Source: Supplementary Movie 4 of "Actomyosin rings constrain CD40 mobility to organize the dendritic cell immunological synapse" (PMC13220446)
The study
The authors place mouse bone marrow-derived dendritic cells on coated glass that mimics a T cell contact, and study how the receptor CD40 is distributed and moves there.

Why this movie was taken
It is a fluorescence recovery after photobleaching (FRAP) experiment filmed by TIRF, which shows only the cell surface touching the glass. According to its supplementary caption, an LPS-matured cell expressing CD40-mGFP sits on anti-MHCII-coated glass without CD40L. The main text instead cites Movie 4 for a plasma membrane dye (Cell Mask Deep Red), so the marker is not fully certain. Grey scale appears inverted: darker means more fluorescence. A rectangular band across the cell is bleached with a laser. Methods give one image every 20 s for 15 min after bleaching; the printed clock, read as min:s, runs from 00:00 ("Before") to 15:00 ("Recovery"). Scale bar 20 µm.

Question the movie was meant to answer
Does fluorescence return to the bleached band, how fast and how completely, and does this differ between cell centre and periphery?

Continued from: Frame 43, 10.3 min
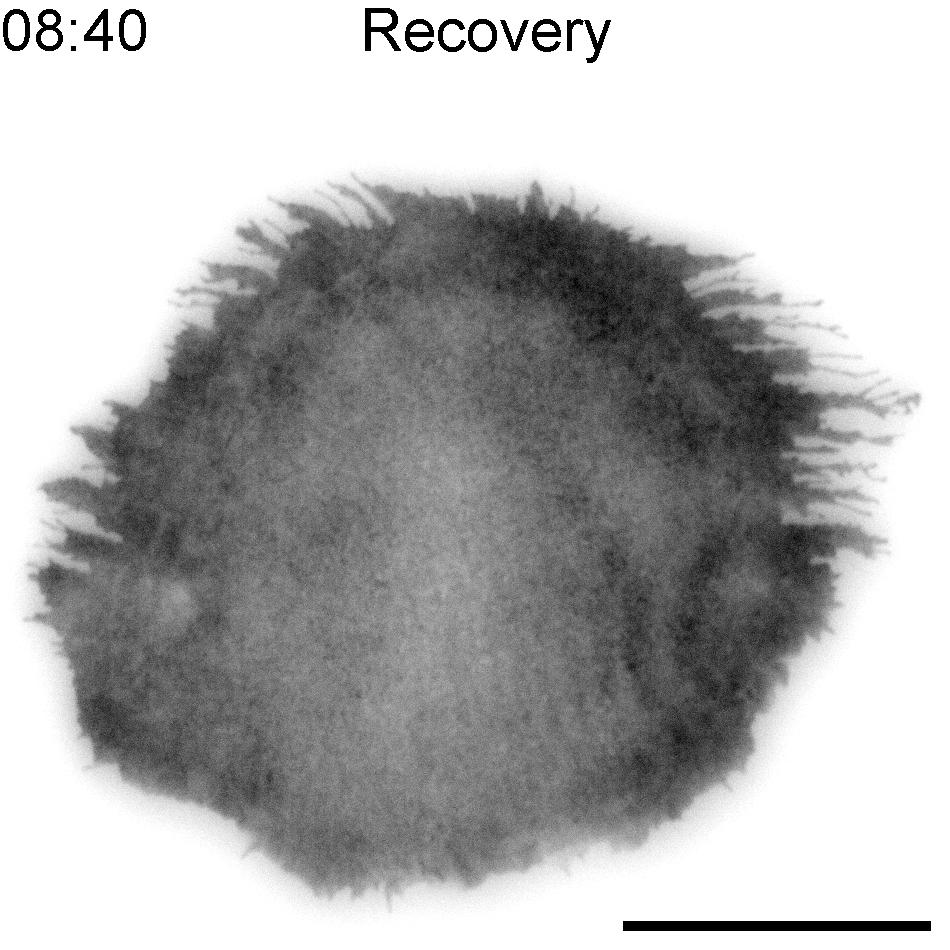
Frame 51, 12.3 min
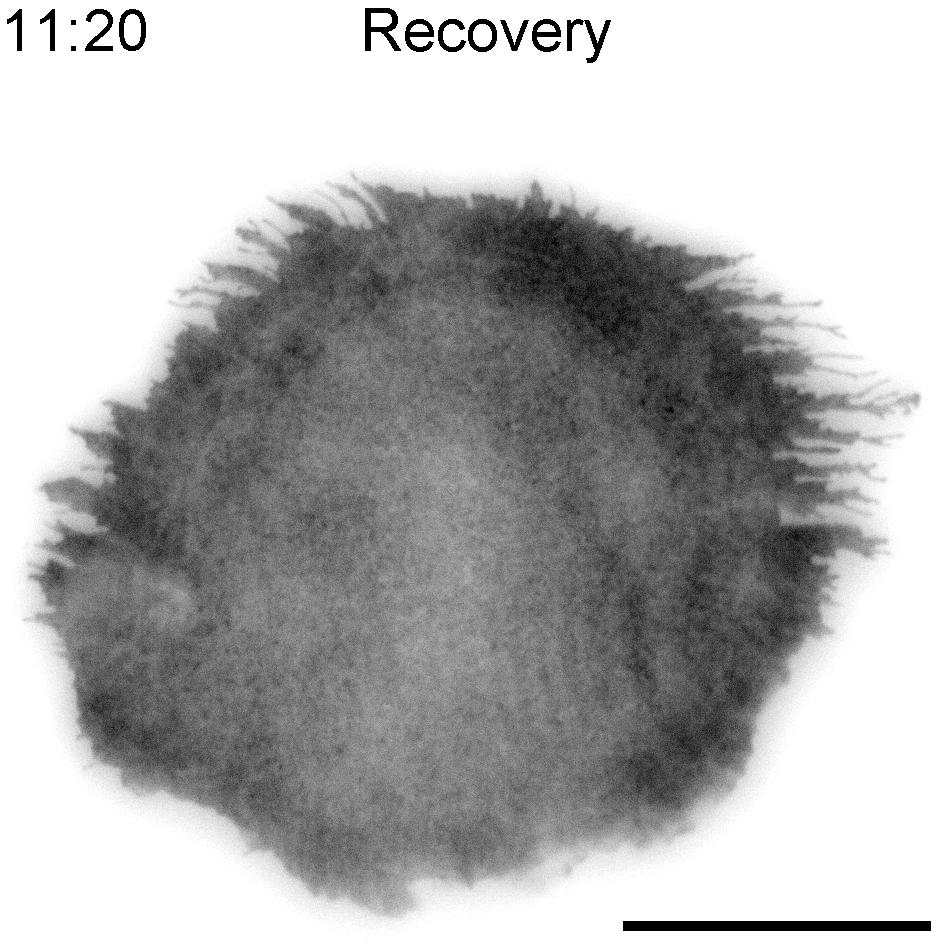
The dendritic cell is still mixing marker between the bleached strip and its flanks, but at 11:20 the change since 08:40 is slight. The middle gains about 3% and stands near 85–90% of its prebleach signal, about level with the distant flanks, which have declined to 88%; it remains a shallow pale zone partly because it was paler to begin with. Diffusion at 0.1 µm²/s would still leave a deficit near 25%, so the true exchange has been somewhat faster, or membrane changes have added signal centrally. The upper strip, near 72%, now lags.

The lower margin has switched from withdrawal back to protrusion: a smooth lobe now covers the short spikes and extends by about 1 µm, with patchy, faint membrane beside it, probably a ruffling lamellipodium. The long-fibre tips hold.

Inside the long-fibre flank, a few compact spots appear within a patch that stays in nearly the same place from about 09:40. This outlasts the earlier brief visitors, suggesting docked vesicles, folds or small clusters. The curved bands hold their positions.

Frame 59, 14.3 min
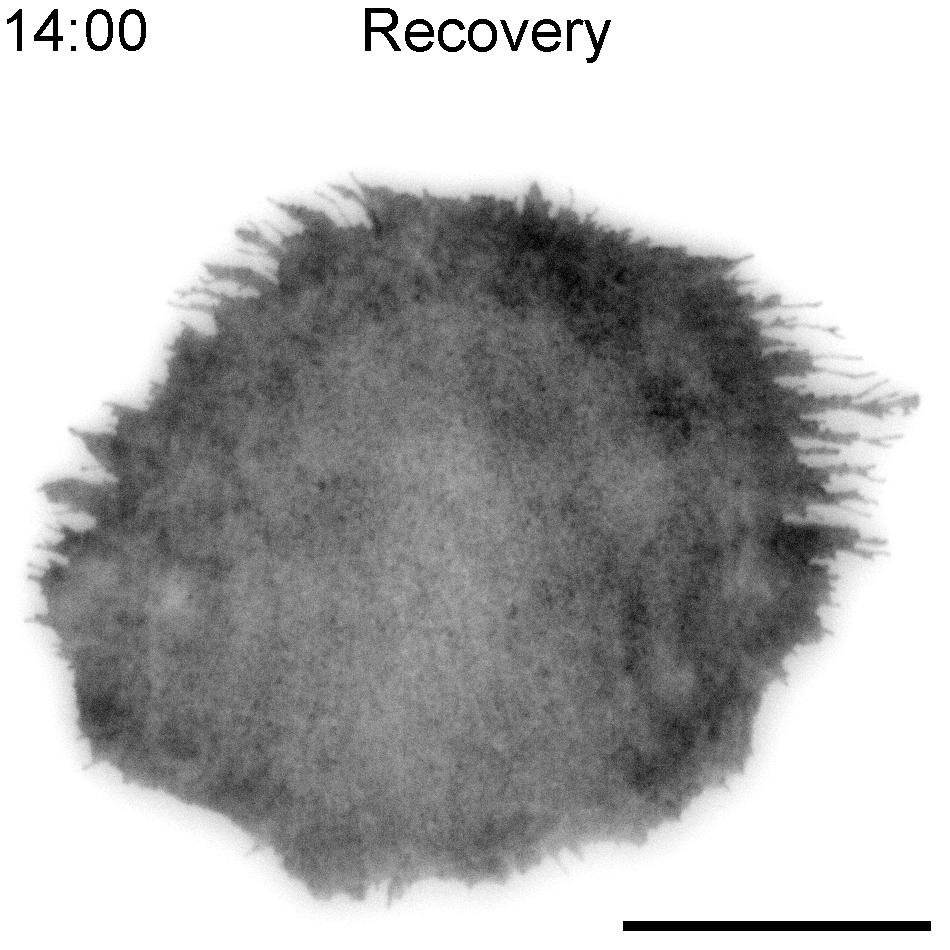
The dendritic cell reverses its edge movements again, while exchange across the bleached strip is almost too slow to see. The lower lobe withdraws by about 1 µm by 12:20 and leaves short spikes, probably small retraction fibres, so its protrusion was brief. On the long-fibre flank, the sheet fills the uppermost cleft almost completely, by 1–2 µm, while the tips hold and several lower clefts stay open or deepen slightly. The anchored fibres may guide renewed spreading, probably driven by actin assembly, as daughter cells respread along retraction fibres after mitosis in other systems [PMC7614879], but membrane settling onto the glass could look similar.

The middle of the strip stays shallowly pale at 14:00, at 85–90% of its prebleach signal. That matches or slightly exceeds the distant flanks, now near 85%. The bleached band was about 16% of the contact, so complete mixing would leave about 84% everywhere; the remaining central paleness therefore gives little sign of an immobile fraction.

The flank patch persists as its compact spots rearrange, suggesting a lasting site with changing contents. The two curved bands keep nearly the same places; pale pockets beside them probably mark lifted membrane.

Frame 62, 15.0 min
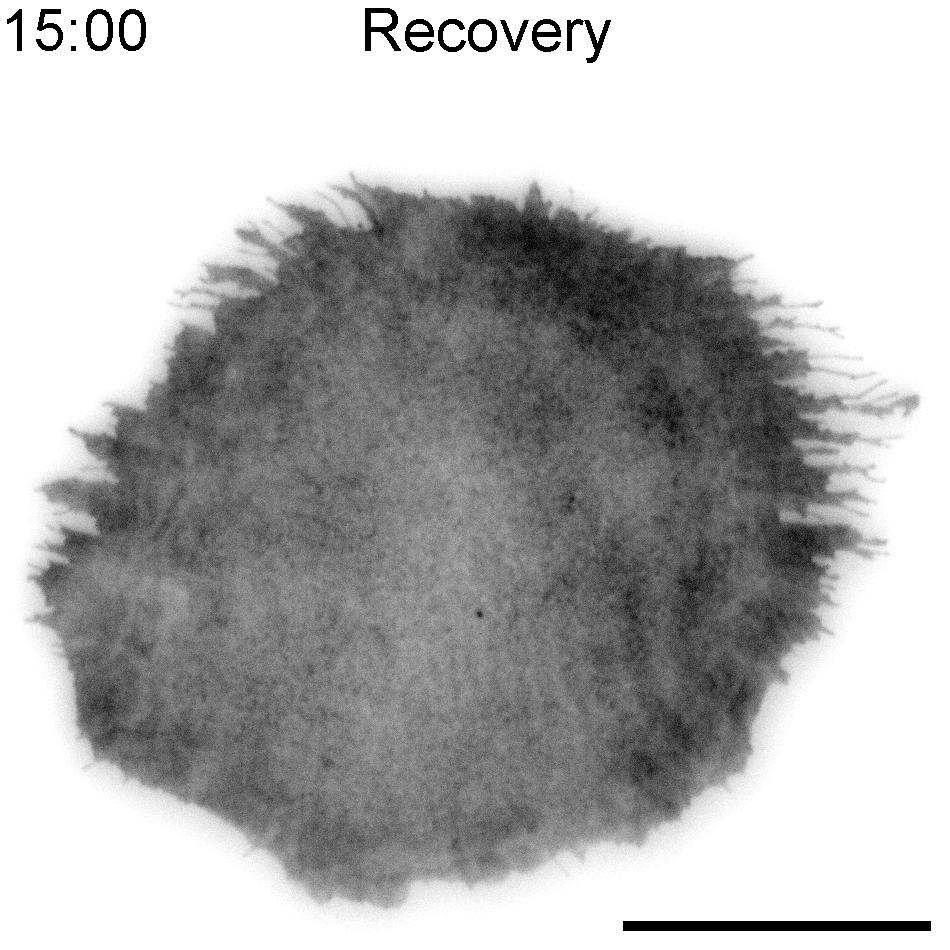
By 15 min the dendritic cell has refilled most of the bleached strip, and exchange through its middle is too slow to show over this last minute. The middle stands at about 85–93% of its prebleach signal and the lower end at 81–88%, at or near the 84% of the distant flanks and the level expected if intact and bleached marker have mixed across the contact. The upper strip, at 75–78%, is lower, but the unbleached rim has also faded to about that level. The pale middle that remains is therefore largely the centre's original sparseness; a small immobile or slow fraction is not excluded. Scaled to prebleach signal, the edges led the centre only in the first minutes.

A sharp spot carrying concentrated marker appears in the pale middle only at 15:00, possibly a vesicle reaching the glass. A neighbouring compact group stays nearly still from 14:20, more like docked vesicles or a small cluster; neither explains the broad recovery.

The lower lobe re-extends by about 1 µm and covers its short spikes, while the long-fibre tips hold. The curved bands stay in place while a pale pocket beside them fills, probably as membrane settles.

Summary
The dendritic cell holds a broad contact on anti-MHCII glass, while marker (probably CD40-mGFP) exchanges within its membrane. Before bleaching, marker is strongest in an uneven rim and sparser centrally, with no central cluster. Bleaching empties a strip about 7 µm wide; by 00:20 its borders have softened into gradients, as lateral diffusion would produce. Scaled to prebleach signal, the strip's axis recovers to about 50% at its ends and 42% in the middle by 01:20, and to 60–70% throughout by 03:20. By 15:00 the middle is at 85–93%, the lower end at 81–88% and the upper end at 75–78%.

The early pace fits about 0.1 µm²/s in the middle and nearer 0.2 µm²/s toward both ends. Mobility may differ there, or intact marker may also enter around the edge.

The edge meanwhile remodels around fixed attachments. Flank membrane retracts 1–3 µm, mostly by 03:20, while fibre tips hold and the uppermost cleft later refills; the lower lobe repeatedly advances and withdraws. The contact itself persists throughout.

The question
Largely answered for this cell. Fluorescence returns within 20 s, passes half between about 01:20 and 02:20, and is nearly complete by 15:00 (compare the bleach frame with 03:20, 08:40 and 15:00). Both ends lead the centre at first (about 30% against 20–25% at 00:20), but the centre catches up by 03:20 and finally exceeds the upper end. The rim's prolonged visual lead therefore does not show a lasting difference in mobility.

Bleaching removed about 16% of the contact's marker, so complete mixing would leave about 84% everywhere. The unbleached flanks end at 84%, although imaging bleach could also dim them. Most marker is therefore probably mobile; the last pale zone is largely the centre's original sparseness, and any fixed fraction must be small. The display clips background and membrane distance to the glass shifts, so these percentages are approximate.

Marker identity remains uncertain. The absence of CD40L is better supported: the cells in Movies 1 and 3, captioned as facing CD40L, gather CD40 in a central cluster, and this one does not. In Movie 3 the centre is slower, at about 7% after 20 s. One cell each cannot establish that CD40L slows CD40.

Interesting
Anchored fibres outlast sheet retraction, and the uppermost cleft later refills along them. They may store membrane and guide respreading, as retraction fibres do after mitosis [PMC7614879]. I am confident that the tips hold, but not about their adhesion molecules. Actin and integrin imaging, integrin blockade, and glass with different anti-MHCII densities would test this.

The lower lobe alternates: advance by 11:20, withdrawal by 12:20, re-advance by 15:00. This could be local cycling of actin assembly and contraction, probing for a T cell. The movements are clear, but regular rhythm is unproven. Faster actin and myosin imaging, with Arp2/3 or myosin inhibitors, would test it.

Compact spots are mostly gone within 20 s, yet one flank patch lasts from about 09:40 with changing contents, and a sharp central spot appears only at 15:00. The brief spots may be vesicles visiting the glass, the patch a docking site or receptor cluster; confidence is low. Two-colour TIRF with endosomal markers, a membrane dye and pH-sensitive CD40 would separate vesicles, fusion, folds and clusters.

The main dark band beside the strip keeps its place from first frame to last, so it is an anchored ridge or an illumination fringe; changing the TIRF beam direction would tell which.

